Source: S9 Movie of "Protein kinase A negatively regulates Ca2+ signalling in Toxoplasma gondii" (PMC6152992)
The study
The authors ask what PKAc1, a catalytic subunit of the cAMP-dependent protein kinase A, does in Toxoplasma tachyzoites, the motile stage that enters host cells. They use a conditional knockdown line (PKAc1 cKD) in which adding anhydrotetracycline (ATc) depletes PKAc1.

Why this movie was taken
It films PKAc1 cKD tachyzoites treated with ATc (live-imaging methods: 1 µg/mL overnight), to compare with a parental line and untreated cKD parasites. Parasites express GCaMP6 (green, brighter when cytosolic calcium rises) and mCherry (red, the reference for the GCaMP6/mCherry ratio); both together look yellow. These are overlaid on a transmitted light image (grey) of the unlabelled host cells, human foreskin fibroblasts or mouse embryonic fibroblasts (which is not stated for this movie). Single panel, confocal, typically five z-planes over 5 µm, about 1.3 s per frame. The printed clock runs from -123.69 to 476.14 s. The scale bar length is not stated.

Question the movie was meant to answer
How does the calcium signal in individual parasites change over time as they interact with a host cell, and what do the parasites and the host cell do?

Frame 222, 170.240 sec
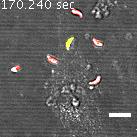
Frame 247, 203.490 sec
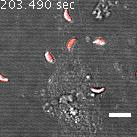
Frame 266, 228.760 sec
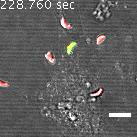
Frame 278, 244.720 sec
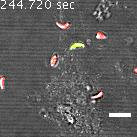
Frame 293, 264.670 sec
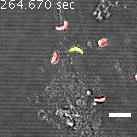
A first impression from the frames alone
Host retraction starts sharply and runs at a nearly constant pace for about 70 s. Seen, by eye: the granule is almost fixed until about 163-168 s, then moves inward by similar steps in successive sampled intervals to about 235 s before slowing. Inference: passive elastic recoil after lost adhesion should be fastest at first and decay at once. A steady pace suggests active actomyosin contraction, for example after calcium entry into the host, or sequential peeling of adhesions. This distinguishes between causes the notes left open.

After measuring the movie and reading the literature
Host cell retracts abruptly, but not steadily
In this one filmed cell, about 160 seconds after a calcium-dysregulated Toxoplasma parasite begins entering, the fibroblast starts shortening almost at once over its visible length; one granule moves steadily for about 50 seconds, but 17 of 18 separate spots tracked slow down, and the time course cannot tell active contraction from ordinary detachment.

What cannot be answered comes first: these movies carry no host calcium, adhesion or permeability marker and no myosin inhibitor, so the cause of retraction is untested. The one available test went against the reader. A passive model with gradually failing adhesions and an active model with ramping contraction fit equally in 18 of 20 tracks, and the active model was better in none.

The onset is real. After the parasite enters, the host sits still, then the granule leaves its place at 161.8 s and reaches full speed within about ten seconds. Fixed landmarks move at most ~2 px while the granule travels over 30. The rest of this cell joins almost at once: onset over 18 separate tracks is 162.7 s, interquartile range under two seconds, with no trend along the long axis. One measure gives a sideways trend (rho 0.56) and another does not, so uneven release across the width remains possible.

The steady pace is local. The granule holds ~0.31 px/s for about 50 s, then a second pace of 0.23 px/s until about 290 s. But 17 of 18 tracks slow by at least a quarter, and to 235 s an exponential beats a line in 18 of 18. Against my smooth account, the granule's two-pace track is better drawn by two lines, as are 7 of 20 tracks overall; I do not know why.

All 18 tracks are fastest only after 175 s. Two further collapses, S4 and S5, also peak late and then fall, so 0 of 2 repeat a steady pace; S6 was too bleached to use. One untreated and one PLP-1-lacking control showed no host retraction.

A late peak argues against instant release and recoil, though that form is nearly as good in 6 of 20 tracks. It does not show contraction. Trypsin-detached fibroblasts retract along a sigmoid over tens of seconds, and passive bond breaking reproduces this (the nearest paper opened). Calcium entry is not implied either: one pore-forming toxin drives actin-dependent retraction without calcium influx.

The source paper reports the detachment, its timing and PLP-1 dependence, but I found no host speeds in the figures and text opened. Fig 5C labels egress and collapse at 255 s; shortening starts ~93 s earlier, before the parasite's calcium dip at 190-198 s.

What is left as new is modest: displacement curves of three collapsing hosts, one cell each, consistent with familiar detachment.

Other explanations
1. Active actomyosin contraction as dominant cause (about 25%), by host calcium or otherwise. For: abrupt onset, long-axis shortening. Against: better than the passive model in 0 of 20 tracks; not excluded either. Calcium is not required in a pore-toxin analogue.
2. Instant release with single-exponential recoil (about 5%). Against: speed peaks late in 18 of 18 tracks; gradual release fits better by over 5% in 14 of 20; S4 and S5 peak late. For: in 6 of 20 it is about as good, and the ramp lasts only ~3-13 s in most fits.
3. Peeling travelling from one end (about 5%). Against: speed-normalised onset has no trend with y (rho -0.06, p 0.82; hinge rho -0.24, p 0.34). For: 10%-crossing time correlates with x (rho 0.56, p 0.017; earlier fixed-threshold rho 0.47), although hinge onset does not (rho 0.02, p 0.92). A local step at the granule (~212 s) could be a late local detachment.
4. Drift or focus (<2%): static landmarks.
5. Parasite tugging the granule: flow is cell-wide, so unlikely as the general cause; a local effect on the granule is not excluded.

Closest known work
Nearest opened: PMC4157833 (passages): NIH 3T3 trypsin de-adhesion, sigmoidal retraction (time constants 80-30 s and 30-8 s by substrate) with a passive prestress plus bond-breaking model. Same kind of curve; trigger and measure (whole area) differ. PMC6152992 (source, opened): same collapse, timing, PLP-1 dependence; no kinetics found. PMC3210454 (passages): pneumolysin causes actin-dependent, calcium-influx-independent astrocyte retraction within 30 min; slower, sublytic. PMC6669444 (not opened, abstract): perfringolysin O pores trigger actomyosin remodelling. PMC6294395 (not opened, abstract): TgPLP1 in egress. Left as new: only the displacement time course of three parasite-triggered collapses (one cell each).

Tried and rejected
Logistic fits are worse than the exponential in every window and worse than a line to 210 and 235 s. Effective-sample AIC is unreliable (effective n 0-3 in places). The first debris tracker failed at the frame edge and was redone. Early claims from overlapping seeds were rechecked on 18 non-overlapping tracks. Fixed 0.8 px thresholds bias slow sites late, so onset was speed-normalised. Track (44,60) failed in a check (rms 1.3 px) and is included in the n of 20; tracks at (64-69,50) slipped on to a parasite and are not used. S5 15% onset (8.6 s) is noise; sustained motion starts ~74-88 s. S4 has a second jerk at 42-46 s and too few still tracks for drift correction. S6 area: bleaching. S8/S11 upper percentiles contain moving parasites. S12 not opened.

